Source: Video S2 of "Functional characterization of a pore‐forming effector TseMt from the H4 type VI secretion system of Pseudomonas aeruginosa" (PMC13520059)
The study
The authors examine H4-T6SS, an additional T6SS gene cluster in the clinical isolate LYSZa7, and a putative effector it encodes, TseMt (gene RS08520). A T6SS is a contractile sheath-tube machine that delivers proteins into neighbouring cells.

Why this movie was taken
To compare mutants lacking TseMt or components possibly linked to its delivery. The parent, H4-Para, lacks working H1-H3 systems and has H4 under an arabinose-inducible and a constitutive promoter. Top row, left to right: H4-Para, Δ8520 (tseMt deleted), ΔvgrG4b (spike protein). Bottom row: ΔDUF4123 (chaperone), Δpaar4 (spike tip protein), and ΔT6SS-Para, a control that also lacks tssM4. Green is an sfGFP fusion used to follow sheath assembly; the legend says TssH4-sfGFP, but the main text describes TssB4-sfGFP. Live cells, imaged every 10 s for 5 min; printed clock in seconds. Each field is stated as 15 × 15 µm; scale bar length not given.

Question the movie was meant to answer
How does the distribution of the green signal over time compare among the six strains?

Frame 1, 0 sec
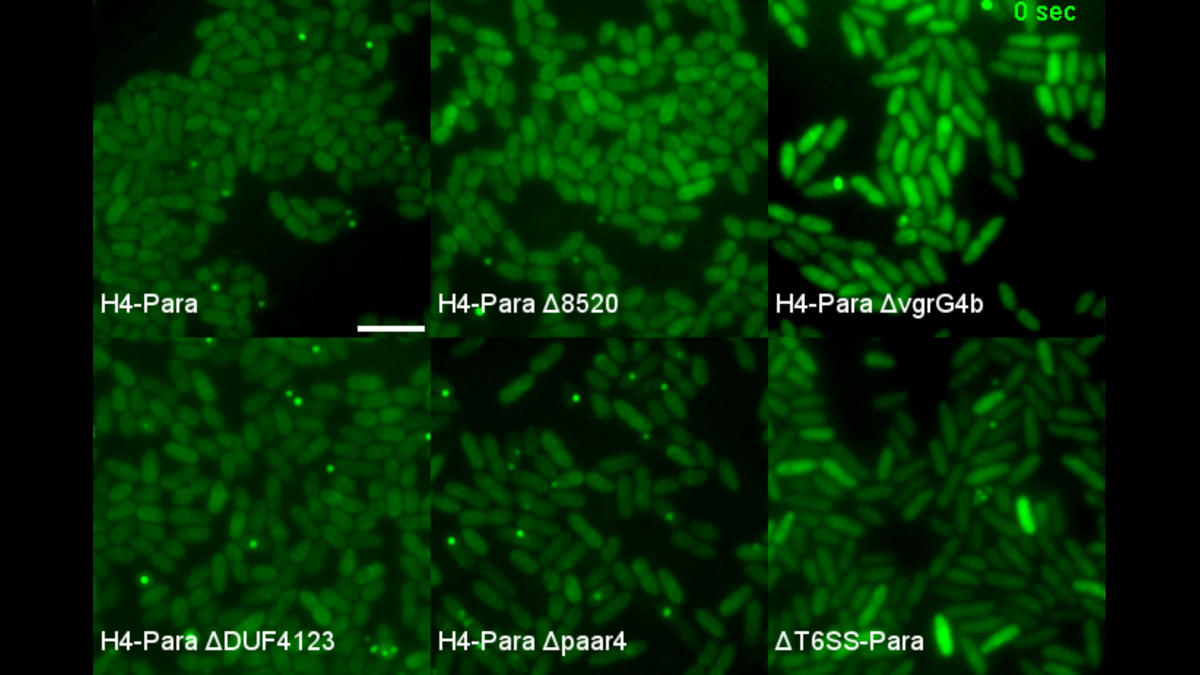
Each of these *Pseudomonas aeruginosa* cells can potentially build H4-T6SS, a contractile injection machine. In well-studied T6SSs, a membrane complex containing TssM anchors a baseplate carrying the VgrG spike and PAAR tip. An Hcp tube and its TssB-TssC sheath then extend into the cytoplasm, sheath contraction fires the tube with its effectors, and the ATPase TssH (ClpV) recycles the spent sheath. DUF4123 proteins typically load effectors onto VgrG. In some T6SSs, missing effectors, chaperones or spike parts impair assembly or secretion (PMC8668125, PMC6945064), so the mutants ask whether H4 still assembles without TseMt or its possible delivery partners.

Most fusion protein is diffuse in the cytoplasm. Discrete foci mark a minority of H4-Para cells and are readily found in ΔDUF4123 and Δpaar4, but look sparser in Δ8520. ΔvgrG4b cells hold a brighter diffuse pool, except the one with an intense focus near its end, whose cytoplasm is dimmer than its neighbours', as if the focus had drawn in much of the pool. ΔT6SS-Para is mainly diffuse, with very uneven expression and a few faint puncta, so puncta alone do not prove anchored, working machines.

The paper's companion movie of TssB4-sfGFP in the same parent is full of straight, cell-wide rods. The foci here are compact and round, which fits TssH4, the tag named in this movie's legend, gathered on contracted sheaths better than extended sheaths. Short sheaths or aggregates remain possible.

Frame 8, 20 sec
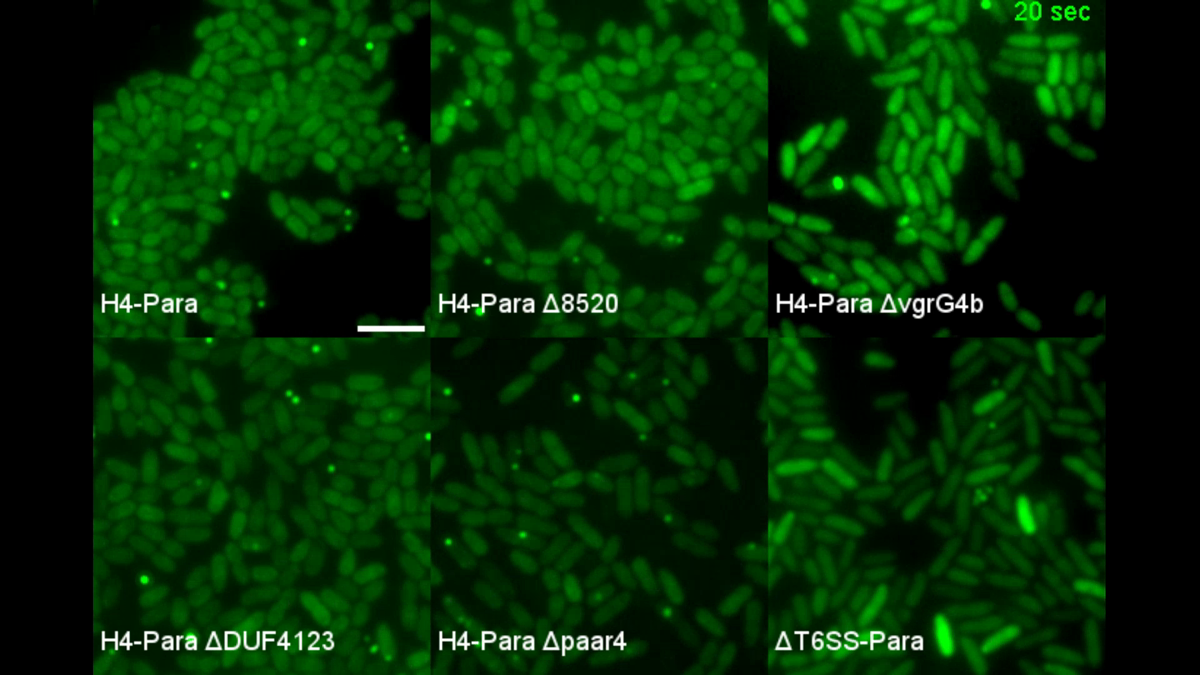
The tagged H4 component is moving between the diffuse pool and compact assemblies within 10-20 s. In H4-Para, a bright focus forms between 10 and 20 s inside a cell that was among the brightest, and a focus in the lower cluster resolves into two by 10 s, then appears mainly as one. Many others persist in place. The H4-Para field brightens overall after the first time point, so I do not count general brightening as assembly.

The ΔvgrG4b cell with the intense focus loses about half of its diffuse signal in these 20 s, while its neighbours change little. The focus is therefore probably still drawing in that cell's own pool, rather than sitting inert.

Other mutant foci change too: Δ8520 gains several, two faint foci appear in a lower ΔvgrG4b group, and in ΔDUF4123 one nearly vanishes by 10 s, as its cell's diffuse signal rises, while another peaks at 10 s and is gone by 20 s. Many Δpaar4 foci persist. None of these components is therefore clearly an all-or-none requirement for forming foci, and the early sparseness of Δ8520 now looks less secure.

ΔT6SS-Para puncta barely change, so turnover separates the strains better than presence. Disappearance fits recycling, but also movement out of focus; no extension-contraction cycle is resolved.

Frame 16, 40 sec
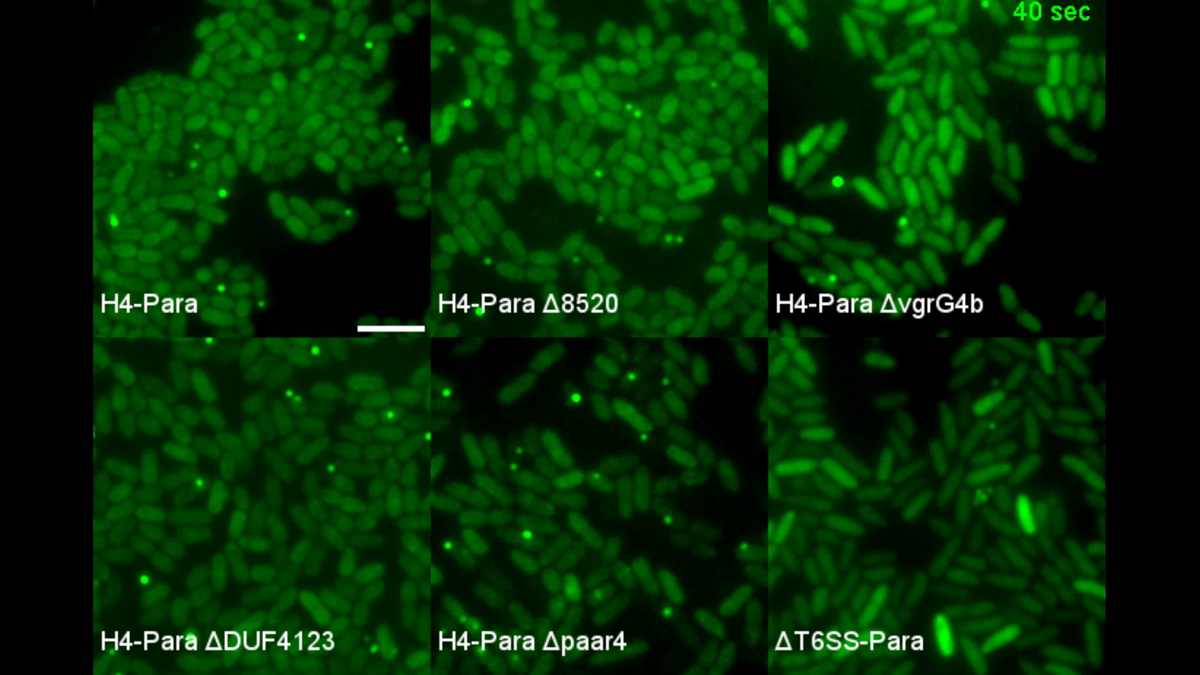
The H4 assemblies keep forming and disappearing without TseMt. In Δ8520, two closely spaced foci and another separate focus have arisen by 40 s where there was only diffuse signal at 20 s, so early sparseness in this strain was not a block to assembly. ΔDUF4123 gains two bright foci and dims one of a close pair. One of its cells also loses the last of two foci as its diffuse signal rises slightly, as expected if the fusion protein returns to the cytoplasm.

The opposite happens in ΔvgrG4b: the cell with the intense focus continues to darken, to about a third of its starting diffuse signal at 40 s, while the focus stays put. That focus is probably gathering most of the cell's free fusion protein. The parent loses one of two neighbouring foci, and one member of the new lower ΔvgrG4b pair fades.

Most Δpaar4 foci persist, though one near a cell end fades by 40 s. This whole field gained contrast at 30 s, so its brighter foci are not evidence of growth.

ΔT6SS-Para again shows no clear turnover, which fits new foci depending on a TssM-anchored machine. Other VgrG or PAAR proteins could stand in for the missing ones, as they do for basic secretion in *Serratia* (PMC4924876), but nothing here tests that. Focus formation alone does not show firing or effector delivery.

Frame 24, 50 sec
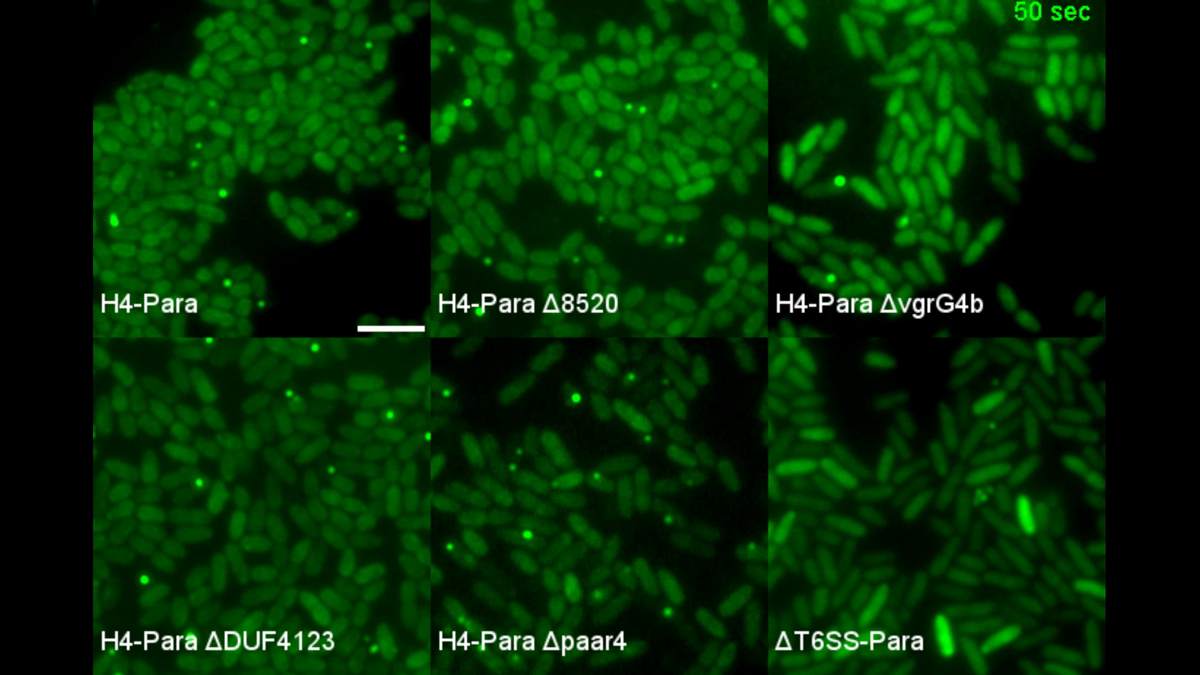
Several H4 assemblies shift position within cells that hold still, so not every focus is rigidly fixed to the envelope. In H4-Para, the focus in the lower cluster moves a fraction of a cell length in 10 s, and a close pair rearranges. In Δ8520, one member of the upper pair moves away from the other. In *Vibrio cholerae*, contracted sheaths often leave their envelope attachment site a few seconds after contraction and before disassembly (PMC5797969), so these may be spent sheaths. Loss of one focus and assembly of another nearby would look the same at this interval.

The ΔvgrG4b cell with the intense focus begins to regain diffuse signal, up about a third from its low at 40 s, while the focus barely moves. Its fusion protein may be starting to leave the assembly.

Elsewhere turnover is modest. The parent gains a faint focus while one of its bright foci begins to dim, ΔDUF4123 further dims one of its close pair, and ΔvgrG4b loses a faint focus beside a brighter one that persists. The Δpaar4 field dims as a whole, so its fainter foci do not show disassembly. ΔT6SS-Para puncta remain static, which further supports dynamics, rather than presence, as the mark of a working machine.

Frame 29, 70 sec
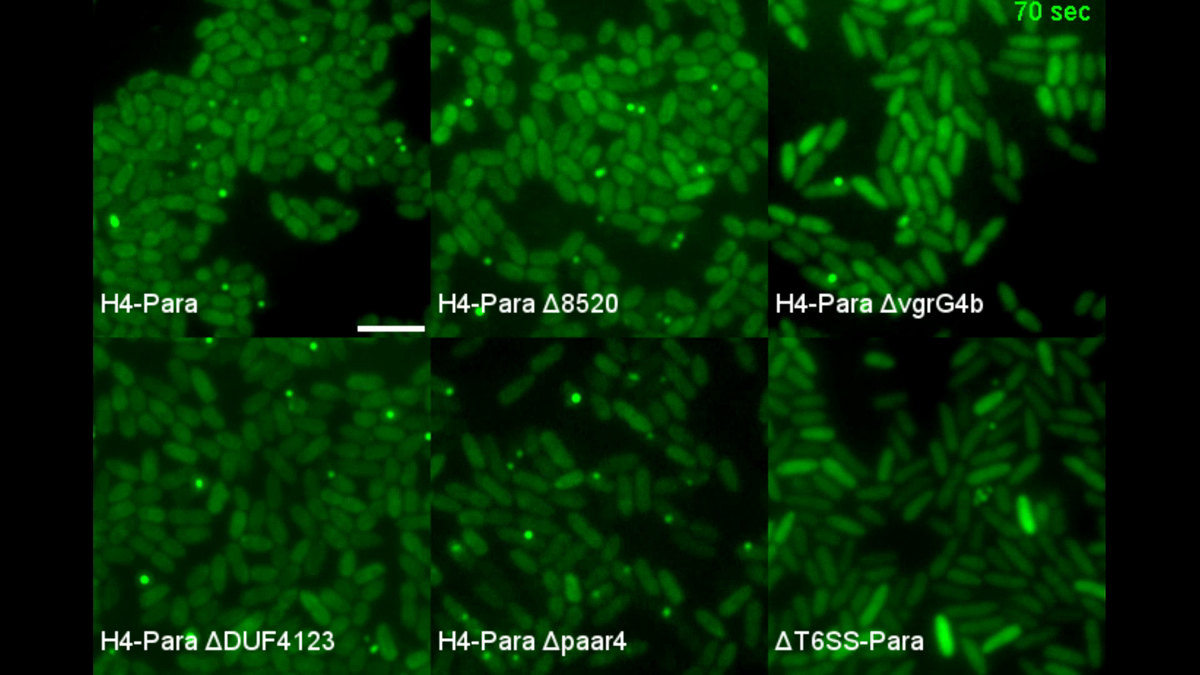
Cells lacking TseMt are still assembling H4 structures. In Δ8520, a focus appears between 60 and 70 s inside a packed cell that had only diffuse signal, another focus brightens, and a third becomes slightly elongated. That elongation could be a short sheath seen from the side, or two unresolved foci.

The parent's foci turn over too. One of its bright foci fades away over 50-70 s, one in the isolated small group is gone by 60 s, and the lower-cluster focus that moved earlier dims, while two faint foci emerge elsewhere by 70 s. Δpaar4 is mixed, with several foci fading while one near the field edge brightens. ΔDUF4123 is nearly unchanged apart from the last fading of one partner, so slow turnover is not unique to the TssM-deficient control, whose puncta stay static.

In ΔvgrG4b, the intense focus shrinks while its cell's diffuse signal rises to about twice its low at 40 s. The two changes together, in a cell that stays in place and in focus, are best explained by fusion protein leaving the assembly for the cytoplasm.

The upper Δ8520 pair stays close and rearranges, which suggests mobile rather than firmly anchored assemblies. The lower pair pivots as a unit at the colony edge, so a loosely attached cell may be turning.

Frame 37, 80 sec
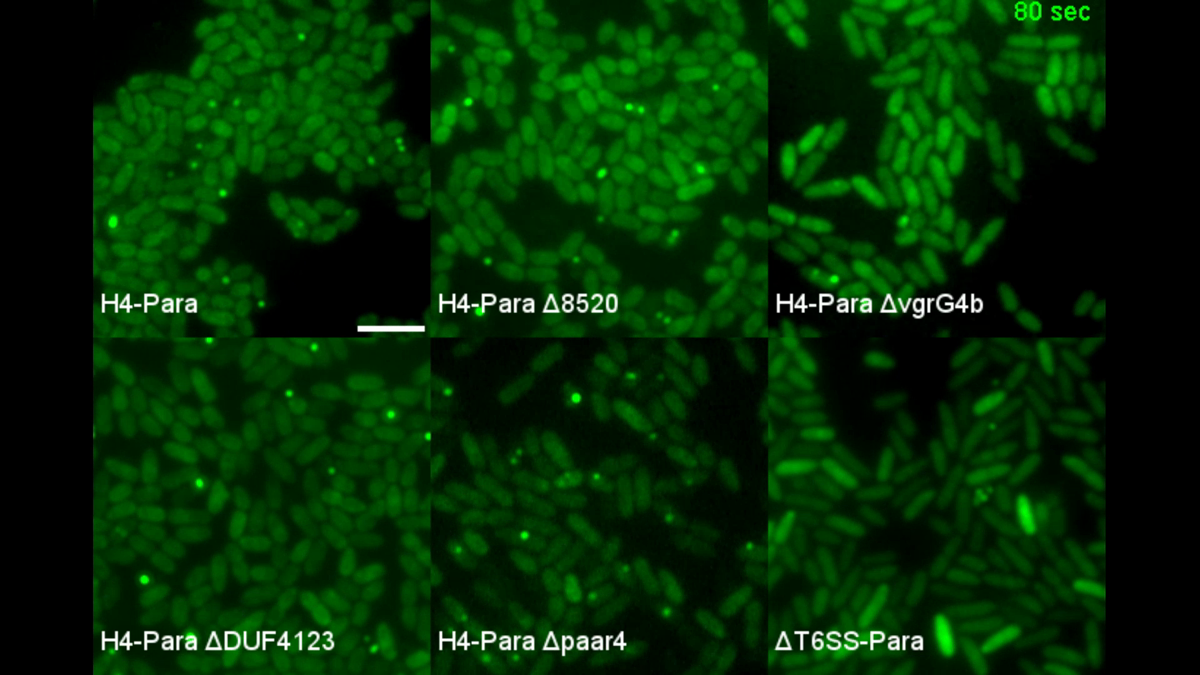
The ΔvgrG4b cell has lost its intense focus near the cell end by 80 s, and its diffuse signal is now about two and a half times its low at 40 s. The cell stays in place and in focus, and its cytoplasm had been refilling since about 50 s as the focus shrank, so the fusion protein has almost certainly returned to the cytoplasmic pool rather than drifted out of view. Neighbouring cells did not brighten, and other foci lower down persist. This reversible gathering does not fit a permanent aggregate. If the tag is on TssH4, it fits recruitment to a contracted sheath that lasted more than a minute and was then dismantled, so recycling probably does not require VgrG4b. I saw no contraction.

Elsewhere turnover is modest. The bright parental foci mostly persist and a few fade, while newer ones strengthen and a focus appears in the small isolated group. The Δ8520 pair at the colony edge draws closer together, again consistent with a turning cell, and its elongated focus remains. ΔDUF4123 and most Δpaar4 foci persist, and ΔT6SS-Para stays static.

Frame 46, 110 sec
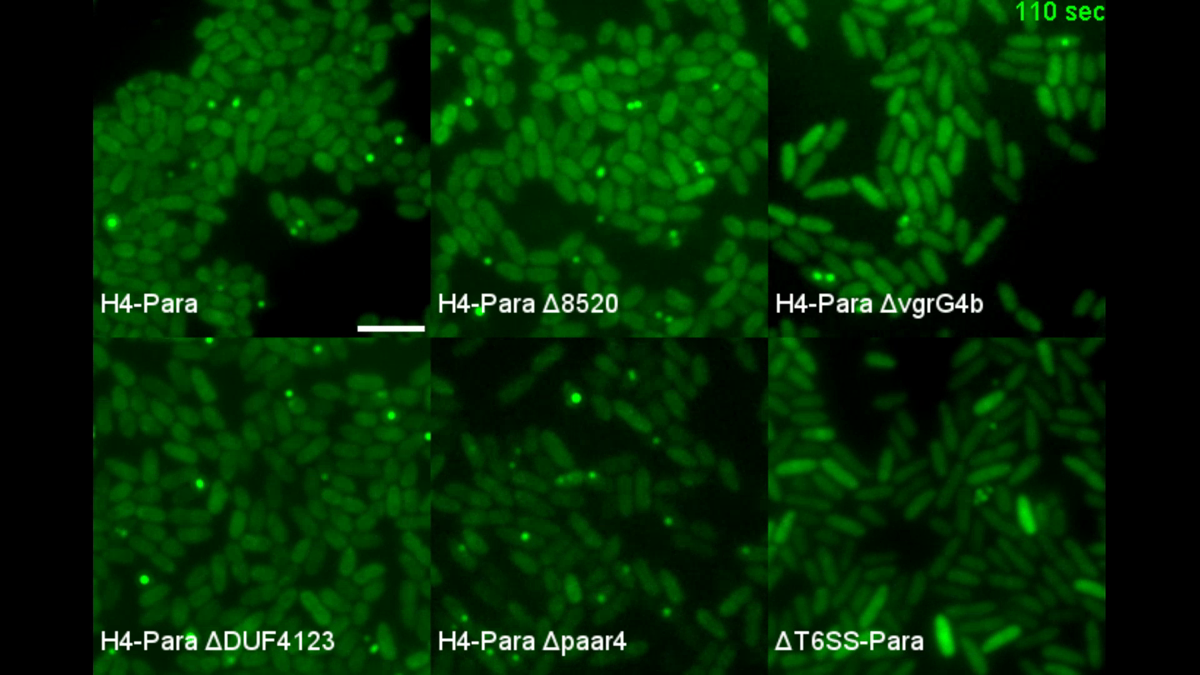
Cells in all five H4-competent strains are building new assemblies. In the lower ΔvgrG4b group, the faint partner of a bright focus becomes almost equally bright by 90 s, and the pair then persists. A separate focus grows from 90 to 110 s in a stacked cell at the far edge of the colony. New assembly after the earlier loss of the intense focus shows the pathway still works in this field without VgrG4b, perhaps with another VgrG supplying the spike.

The parent both loses and gains foci: a bright upper one and one at the colony edge fade out over tens of seconds, two others grow to become among its brightest, and the isolated group now holds a close pair. These changes occur in separate cells, so each probably reflects that cell's own cycle of assembly and recycling, although focal drift may contribute.

In Δ8520, one compact focus resolves into two by 90 s, and the mobile upper pair closes until nearly merged at 100 s, then remains close. These could be neighbouring assemblies or pieces of a broken sheath. ΔDUF4123 gains a focus near the field's lower edge and faint ones elsewhere. Δpaar4 loses a few foci but keeps its brightest, and a partner strengthens beside another. ΔT6SS-Para stays static. No extension or contraction is resolved.

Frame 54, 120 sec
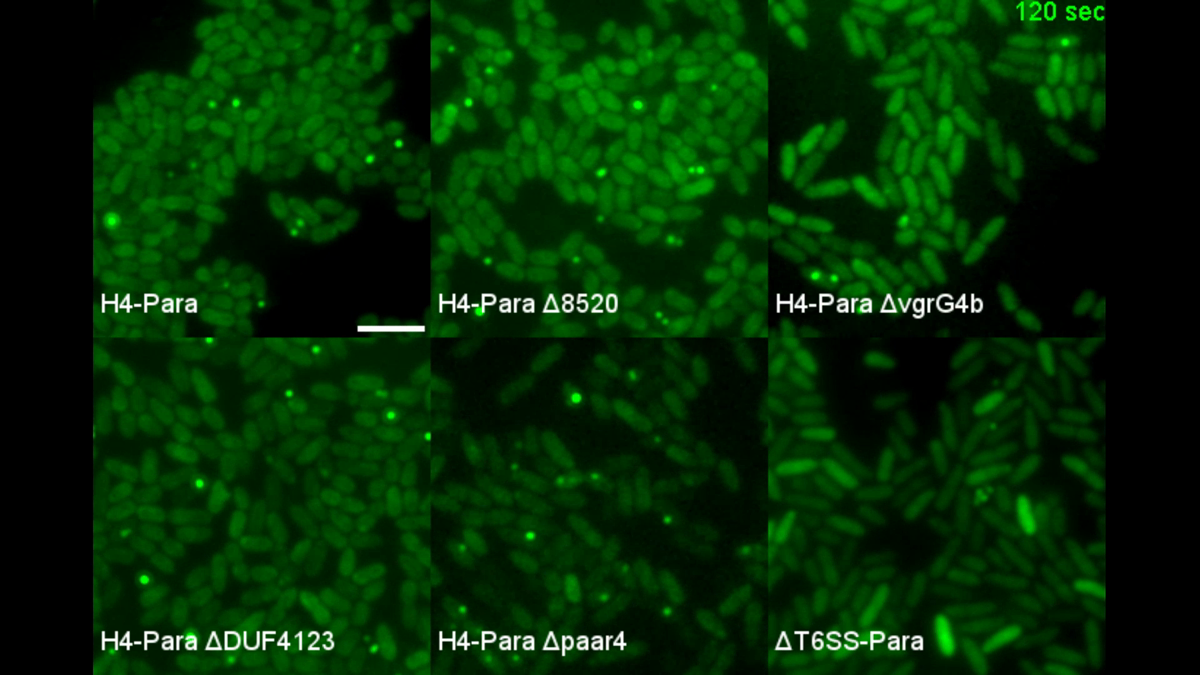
Cells are still adding H4 assemblies while older ones change position. In Δ8520, a new bright focus stands out by 120 s in the upper packed cells, where there was only a faint hint before. The recent focus in a stacked ΔvgrG4b cell and one near the lower edge of ΔDUF4123 also brighten, so assembly continues without TseMt, VgrG4b or the DUF4123 protein.

Also in Δ8520, the close upper pair becomes one bright, round focus. Because the merged spot stays intense, two mobile assemblies probably now overlap along the line of sight, although fusion or loss of one partner remains possible. A second pair swings from oblique to side by side while the surrounding packed cells hold still. That suggests movement inside the cytoplasm, as expected of detached, spent sheaths or aggregates more than of firmly anchored machines. The colony-edge pair also reorients, but a turning cell could explain that one.

In ΔvgrG4b, the lower pair moves clearly apart, with one partner dimmer, so mobility does not depend on TseMt being absent. A parental elongated focus becomes compact, which could reflect contraction, reorientation or two foci overlapping.

Small shifts and brightness changes occur in Δpaar4, and ΔT6SS-Para stays static.

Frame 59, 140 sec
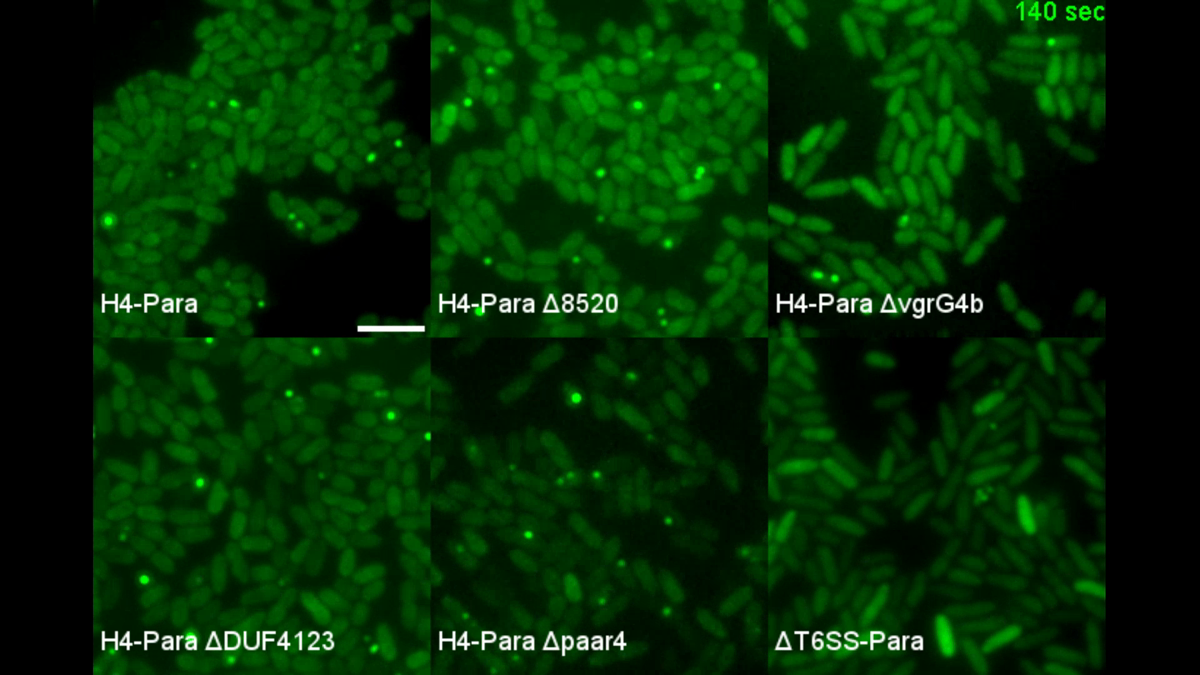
The H4 assemblies continue to move while the cells around them stay put, and a few more are forming. In Δ8520, a faint focus begins to emerge near the top of the packed colony. The focus in the upper stacked ΔvgrG4b cells shifts stepwise by a fraction of a cell length, and its cell's diffuse signal is about a third lower than at 100 s, more than its neighbour's fading. That assembly has probably drawn on the cell's own pool, as the intense focus in this strain did earlier.

The side-by-side Δ8520 pair holds its arrangement through 130 s, then swings to nearly end to end by 140 s. Such a fast pivot suggests two linked or confined assemblies tumbling in the cytoplasm, perhaps pieces of one spent sheath, rather than anchored machines. The upper pair that merged remains a single bright focus, so a chance overlap now looks less likely than stable association or loss of one partner. The colony-edge pair also becomes one compact focus by 130 s.

The lower ΔvgrG4b pair draws slightly closer, and the parent's small isolated group rearranges its foci too, so this mobility is not a mutant defect.

Most ΔDUF4123 and Δpaar4 foci persist, and ΔT6SS-Para remains static. Motion alone does not show firing.

